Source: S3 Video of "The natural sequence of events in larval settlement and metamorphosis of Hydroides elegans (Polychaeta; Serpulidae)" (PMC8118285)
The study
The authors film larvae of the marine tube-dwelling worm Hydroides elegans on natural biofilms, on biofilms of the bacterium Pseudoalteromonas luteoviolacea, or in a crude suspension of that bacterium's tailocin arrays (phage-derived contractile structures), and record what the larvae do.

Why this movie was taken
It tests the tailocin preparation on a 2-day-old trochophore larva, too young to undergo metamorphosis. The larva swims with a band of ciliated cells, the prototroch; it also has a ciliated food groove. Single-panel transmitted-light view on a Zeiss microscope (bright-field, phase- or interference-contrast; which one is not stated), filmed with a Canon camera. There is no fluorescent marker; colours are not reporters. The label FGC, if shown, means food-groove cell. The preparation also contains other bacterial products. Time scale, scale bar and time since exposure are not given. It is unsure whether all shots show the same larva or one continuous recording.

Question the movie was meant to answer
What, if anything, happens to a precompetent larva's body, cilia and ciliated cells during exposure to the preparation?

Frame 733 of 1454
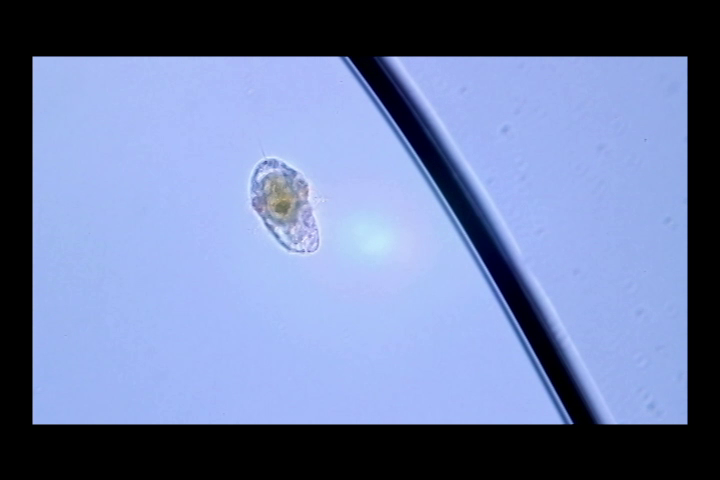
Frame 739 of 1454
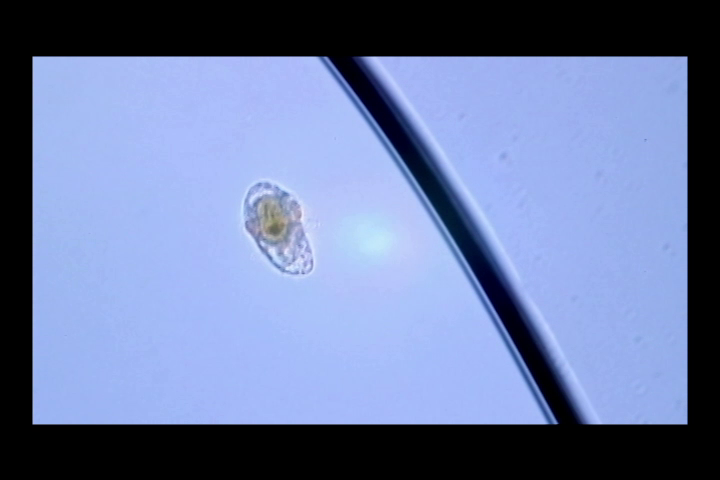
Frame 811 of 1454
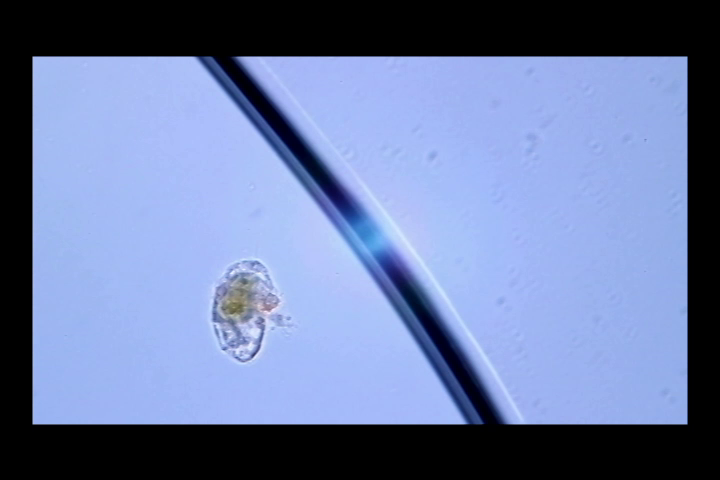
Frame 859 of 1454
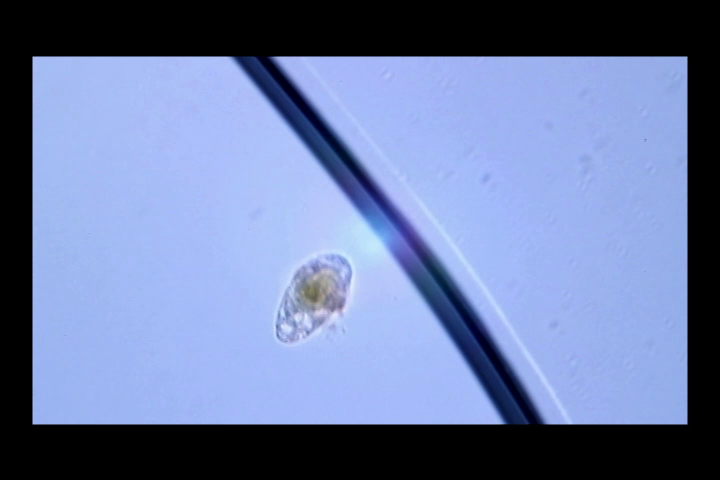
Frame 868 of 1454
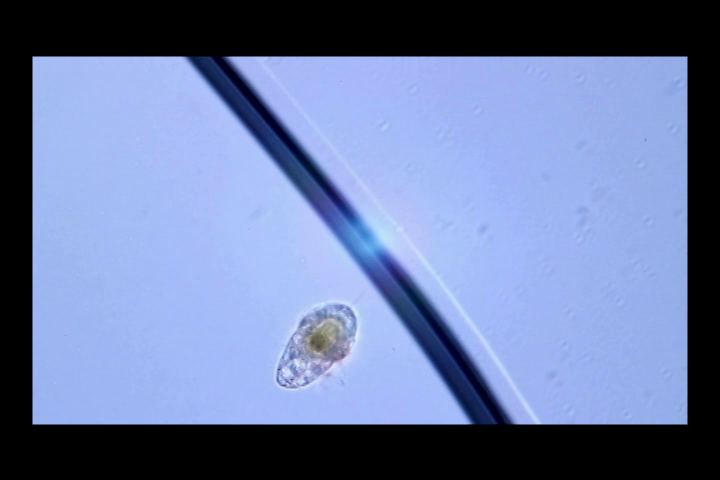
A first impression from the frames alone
The injured larva appears to turn toward whichever side the debris is on, so its heading swings in step with its roll. Seen: judged by eye against the drop edge, the broad end swings one way from about frame 673 to 733 while strands last show on one flank. It swings back from about 747 to 896 while they lie on the other flank. It reverses again from about 896 to 1044 after they have crossed over, and starts back by 1099 after they cross once more. In each half-cycle the front turns toward the debris-bearing side. Known: trochophores swim on helices because of constant body-fixed asymmetries in thrust, so coupling of roll and heading is not abnormal in itself. Inference: the side turned toward may be the side with weaker ciliary drive or added drag, so local ciliary loss at the mouth or food-groove sector would be steering the animal. The notes recorded an uneven heading but did not link it to the roll phase.

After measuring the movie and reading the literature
Injured worm larva wobbles as it rolls
In one filmed worm larva losing its swimming cilia, the front swung left and right over just under two rolls, mostly toward the side trailing debris, which looks like ordinary corkscrew swimming; whether the debris or lost cilia cause the turn is untested.

The control that would decide this finding is missing: no movie shows an unexposed larva side-on through a roll. The unexposed larva here is seen end-on, where roll shows and heading does not, and in the sampled frames of the other three movies no larva rolls side-on through a full turn. What follows rests on one larva and just under two cycles.

That larva, losing its cilia in the bacterial preparation, does not simply stop. It swims forward along its own axis in 92% of 181 sampled frames while rolling slowly. Its long axis swings from about 40 degrees right of vertical to 32 left, to 52 right, to about 50 left and back. The swing the first reader saw is real; stage moves shift the image but cannot rotate the body.

Is it turning toward the debris? In the net, yes: in 5 of 5 intervals with debris on one flank the front turned that way, and 84% of 154 scored frames agree in sign. In detail the match is loose. Turning lags the roll by 39-48 frames, roughly 50-60 degrees of a roll. From frame 1006 to about 1040 the larva turns away from the debris. With debris fully lateral at 607-680 it hardly turns, then turns quickly at 685-727. A quarter of arbitrary time shifts match as well as no shift. Debris azimuth is not the special direction.

Nor would a fixed phase show steering. A body rolling about an axis tilted from its length cones once per turn, and anything stuck to its flank keeps step with that swing. Ciliated animal larvae are said always to swim on helices, attributed to ciliary torque and thrust, so coning is the ordinary reading. My own model supports this only weakly: it follows heading and gut position closely, but its tilt differs between the two parts of the shot and it does not consistently predict body length. Active, uneven turning is not excluded. That cilia loss at the mouth side, dragging strands or the notched body set or widened the helix is untested. A slower roll than in the unexposed shots is suggestive only, since playback rates and identities are unknown.

The paper reports cilia and cell loss in these larvae and shows one-sided debris in Fig 5B, but not kinematics; its S1 Table lists "stopped swimming, circling". The nearest precedent I opened is eyespot-driven slowing of nearby cilia steering a rolling Platynereis larva. This is a plausible case of known mechanics, not evidence for injury-driven steering. Side-on tracks of untreated and locally deciliated larvae would settle it.

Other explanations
1. Weakened ciliary drive on the debris flank steers the larva toward it. For: net turn toward debris in 5 of 5 intervals of one larva. Against: turn lags the debris by roughly 50-60 deg of roll, 16 deg of turning goes away from it, nearly no turn at 607-680 with debris fully lateral; fixed phase is expected from any rolling body. Ciliary beat was not measured. About 15% as a real contribution.
2. Drag of the tethered mass turns the larva. For: the mass is lateral and persistent. Against: small, wispy load; same lag. About 8%.
3. Bent or distorted body (notch on the debris flank) makes the silhouette axis swing or adds hydrodynamic asymmetry. For: visible notch; the paper says exposed competent larvae become distorted. Against, as pure image effect: the apical tuft and whole body swing with the fitted axis through tens of degrees. As a contributor to coning, about 30% (overlaps the best explanation).
4. Active, uneven turning (bursts, muscle bending or nervous ciliary control) rather than constant-axis coning. For: bursty turning and the differing tilts of the two parts. Against: turn and roll slow down together at 613-691. About 20%.
5. Stage motion or convection. Against: stage translation cannot rotate the axis, and turning continues while the stage is still at 871-1099. Under 3%.

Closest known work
Nearest opened: PMC2781859 (passages): says ciliated animal larvae always show helical swimming; in Platynereis, slowing cilia next to a lit eyespot reorients the helix as the larva rolls. Same: roll-linked turning and local ciliary slowing as a steering means. Differs: light and nerves, not injury. PMC7017327 (opened, passages): ciliary torque plus posterior-directed flow gives the helical path characteristic of most larvae. Differs: intact larvae. PMC8118285 (source, opened): cilia and cell loss in the same larva, no kinematics. PMC5531833 (opened, no match for the words helical or rotat). PMC8187229 (not opened, abstract): simulated multi-ciliated swimmers with helical trajectories. PMC5308837 (not opened, abstract): asymmetry in drag or propulsion bends a swimming path into a helix, in trypanosomes. Left as new: only that one partly stripped Hydroides trochophore still swims with a swing of about 40-50 deg either side. Six searches found no paper on a partly deciliated trochophore turning toward its damaged side.

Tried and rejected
First stage correction by phase correlation missed the stage jumps, probably by locking to camera-fixed dirt; replaced by background-subtracted correlation. Ring-ellipse versus gut azimuth in the unexposed larva as a coning measure: segmentation failed when out of focus (locking 0.07 meaningless) and tilt cannot be told from body shape end-on; only roll period kept. One-axis spin model to measure the angle between turning direction and debris: offset of about 40-60 deg or its mirror image, but tilt differs between the two parts, some equally good fits have non-monotone roll (down to 38% of steps), and silhouette length is not consistently predicted. Automatic debris score is contaminated by the drop edge near 970-1000, so side was also scored by eye, not blind.

